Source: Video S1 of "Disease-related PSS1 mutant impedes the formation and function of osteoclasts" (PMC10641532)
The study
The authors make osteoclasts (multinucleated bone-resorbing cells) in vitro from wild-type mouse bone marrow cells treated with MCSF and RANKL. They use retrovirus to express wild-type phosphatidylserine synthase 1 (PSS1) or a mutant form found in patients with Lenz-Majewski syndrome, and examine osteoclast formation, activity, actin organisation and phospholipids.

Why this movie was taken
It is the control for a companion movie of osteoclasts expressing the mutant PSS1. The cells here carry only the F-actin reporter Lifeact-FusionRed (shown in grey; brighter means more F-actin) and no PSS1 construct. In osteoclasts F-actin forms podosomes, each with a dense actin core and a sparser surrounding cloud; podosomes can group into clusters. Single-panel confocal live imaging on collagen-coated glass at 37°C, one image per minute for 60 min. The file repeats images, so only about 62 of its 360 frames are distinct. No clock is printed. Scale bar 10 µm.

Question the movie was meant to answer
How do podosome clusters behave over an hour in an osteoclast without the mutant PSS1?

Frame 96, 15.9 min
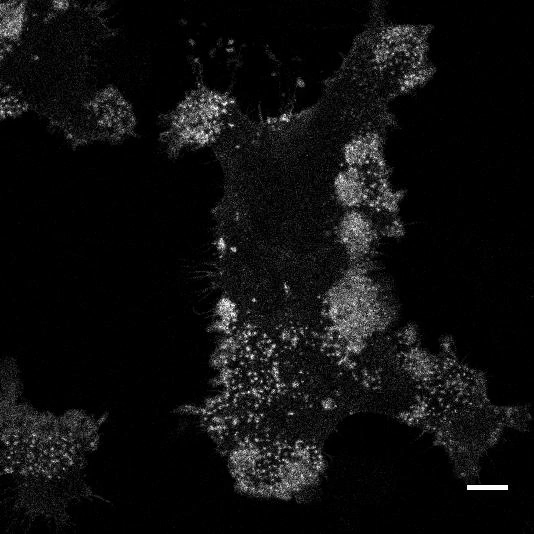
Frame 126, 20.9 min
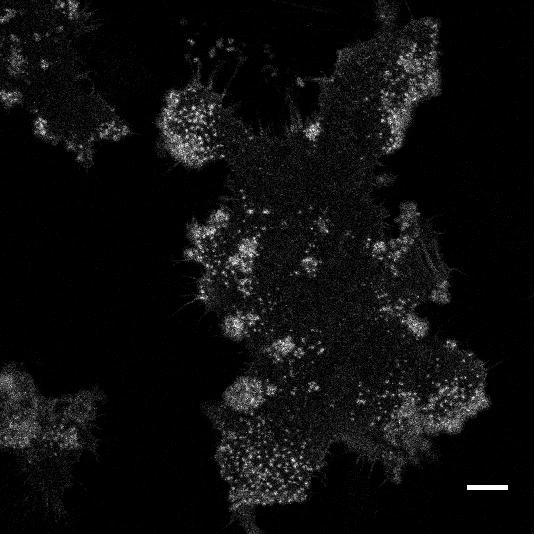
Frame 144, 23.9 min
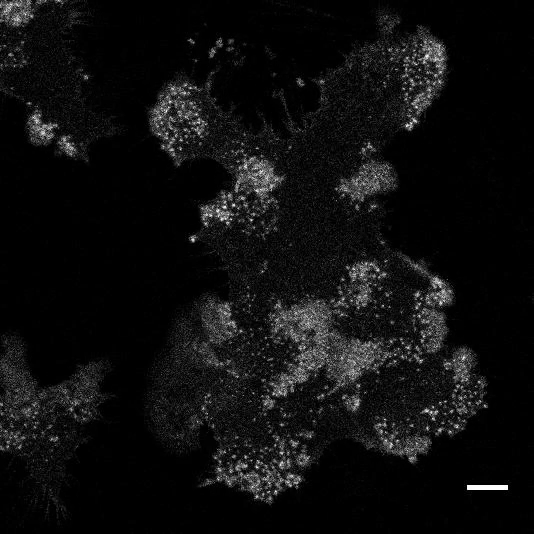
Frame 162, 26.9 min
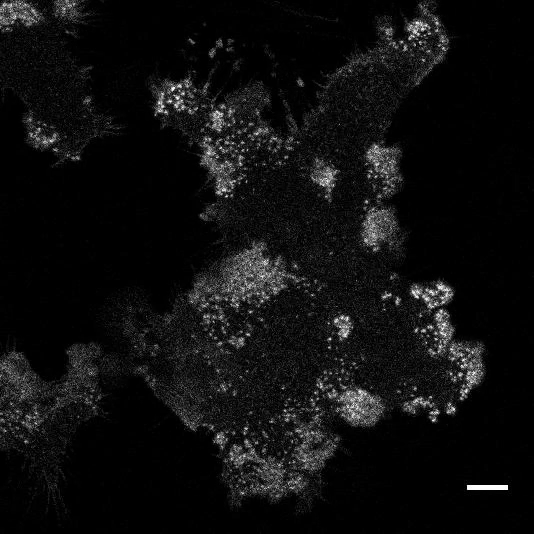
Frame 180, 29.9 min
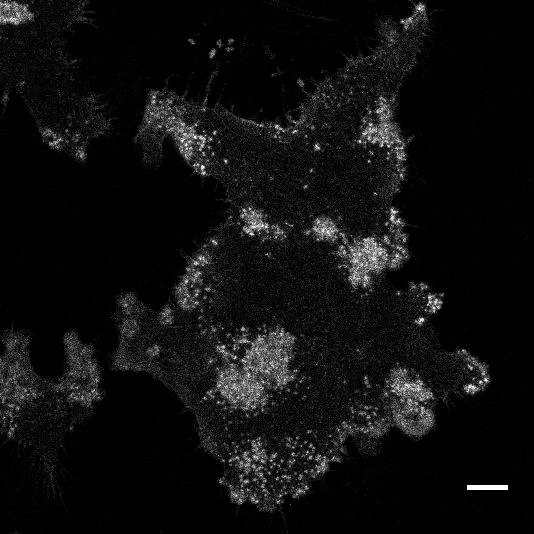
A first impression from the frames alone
Terminal lobes keep separate-core podosome arrays for many minutes while clusters elsewhere turn over in about 3 min. The sampled frames show the upper-left corner lobe packed with well-spaced cores from about 15.4 to 25.6 min, and the right protrusion lined with bright separate cores from about 53 to 60 min. Flank columns and interior islands appear and vanish during the same periods. This suggests two regimes in one cell: travelling dense clusters, and quasi-stationary arrays confined to lobes. The notes treat separate cores as an ageing stage before dissolution, which does not explain arrays that stay in that state. Individual cores may still be exchanging while the array holds its place. Confinement with no fresh ground ahead, membrane tension or curvature, or weaker cloud actin could each stabilise them.

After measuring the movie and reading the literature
Podosome patches stay put in some lobes
In one bone-resorbing cell, patches of actin feet usually leave any given spot on the cell body within a few minutes, but three of the cell's four rounded ends stayed mostly filled for longer stretches, apparently because the feet there are replaced in place and not because each one lasts much longer.

Osteoclasts stand on podosomes, small actin feet that gather into clusters. The first reader saw rounded ends of one control cell keeping fields of separate podosomes for many minutes and proposed two regimes. The evidence is one cell, with lobes boxed by eye. What the causal claim needs, second-scale imaging and patterned lobes, cannot be run here.

What failed comes first. The separate-core state is not special: spacing and core-to-cloud contrast match the rest of the cell, and the upper-left lobe alternates between dense and separate. One of four lobes, the upper right, does not hold. Classified by geometry alone, narrow regions show only a modest gain, and median runs in small discs show none. The right lobe was nearly ordinary in the first half hour. In the mutant movie the terminal lobe of the long process fills and empties.

What stands is that three of four lobes hold place. In windows of equal in-cell area, upper-left, bottom and right lobes stayed over half filled for 14.3, 18.4 and 9.0 min on average, against 5.0 at other edges and 3.7 in the interior, although single windows there reach 21 min. Five minutes on, over half the footprint remained in 53 of 78 sightings in those lobes, against 8 of 62 in the interior, 6 of 46 at other edges and 1 of 9 in the upper-right lobe.

Why? In the bottom and right lobes, five-minute retention simply equals the lobe's usual filling (0.64 v 0.62; 0.54 v 0.53); upper left keeps a small excess (0.56 v 0.46). Elsewhere, retention falls below the usual level (interior 0.22 v 0.31): open membrane clears after a patch, and interior filling tends to return near 9 min. The fine core pattern is nearly forgotten within 3 min in every region, while fixed debris is still recognised. Lobe cores do match slightly better after 1 min (0.45-0.50 v 0.42), so somewhat slower turnover, especially upper left, is not excluded.

My inference is that these lobes are continually restocked with ordinary podosomes. Whether closed ends, protrusion, tension or adhesion keep them filled is untested. Osteoclast rings are already known to halt and last longer when their advance is blocked (PMC3230604), and clusters renewed at leading edges are established (PMC3037472). What is left as new is a lobe-versus-interior comparison in one unpatterned cell.

The paper says only that normal clusters repeatedly appear and disappear; Fig. 2D shows three time points, and Fig. S4 measures actin exchange over seconds. The modest point for a reader is that staying in place is not unique to the mutant.

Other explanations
1. Modestly longer-lived podosomes in the lobes: about 15%. For: higher 1 min core correlation, UL excess at 3 min and over its baseline. Against: bottom and right at the floor by 3 min; 1 min sampling cannot separate slower turnover from slower drift.
2. A separate-core or weak-cloud regime stabilises lobes: about 3%. Against: same spacing and core/cloud ratio; dense and separate phases alternate.
3. Leading-edge maintenance, where podosomes are renewed to support protrusion (established, PMC3037472): about 20%, overlaps the best explanation. For: UR lost its array while thinning, area 286 to 44 um2. Protrusion was not measured against residence.
4. Window, threshold or selection artefact: about 12%. For: lobes boxed by eye; geometry-only classes give a smaller effect; outline bias in shifts. Against: equal in-cell area and thresholds keep the order.
5. Membrane tension, curvature or adhesion differences: cannot tell; not measured.

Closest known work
Nearest: PMC3230604 (opened): osteoclast sealing-zone rings on patterned glass expand 1-3 um/min by treadmilling, halt at a non-adhesive border, and halted rings are more stable; rings blocked by a neighbouring ring or cell also lose a vinculin band. Same: blocked advance goes with a more lasting podosome structure. Differs: rings, imposed barriers. Left as new: clusters, and residence compared between lobes and interior of one unpatterned cell.
PMC3037472 (opened): review; clusters sustain leading edges while podosomes form at the front and go at the back. Differs: polarised cells, no lobe v interior comparison.
PMC5062568 (opened): stationary and moving clusters in dendritic cells with internal actin flow. Differs: not regions of one osteoclast.
PMC10202956 (opened): podosomes within clusters oscillate over several minutes, wave-like. Differs: within clusters of dendritic cells.
PMC7140849 (opened): theory; cites rings of immobile podosomes expanding 1-2 um/min by treadmilling.
PMC1779809 (opened) and PMC3900720 (opened): no matching residence measurement in passages read. PMC3164459 was not available.

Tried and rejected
- 9-10 min cycle inside lobes: the 17 min detrending itself makes a dip (also in Video S2); rebounds +0.40 at 10 min (UL) and +0.28 at 12 min (bottom), none in the right lobe, about one independent site each. Not relied on.
- Narrow-search core matching (+-1.25 um) could miss shifted patterns in the interior; replaced by +-3 um.
- Clipped-disc windows did not equalise in-cell area; replaced by equal-area windows.
- Whole-frame and debris registration: unstable; debris looks fixed by eye.
- Small lower-left cell as a domain-size test: segmentation failed. Untested.
- Disc-run medians did not separate lobes from interior.
- Single-core tracking: not possible at 1 min.

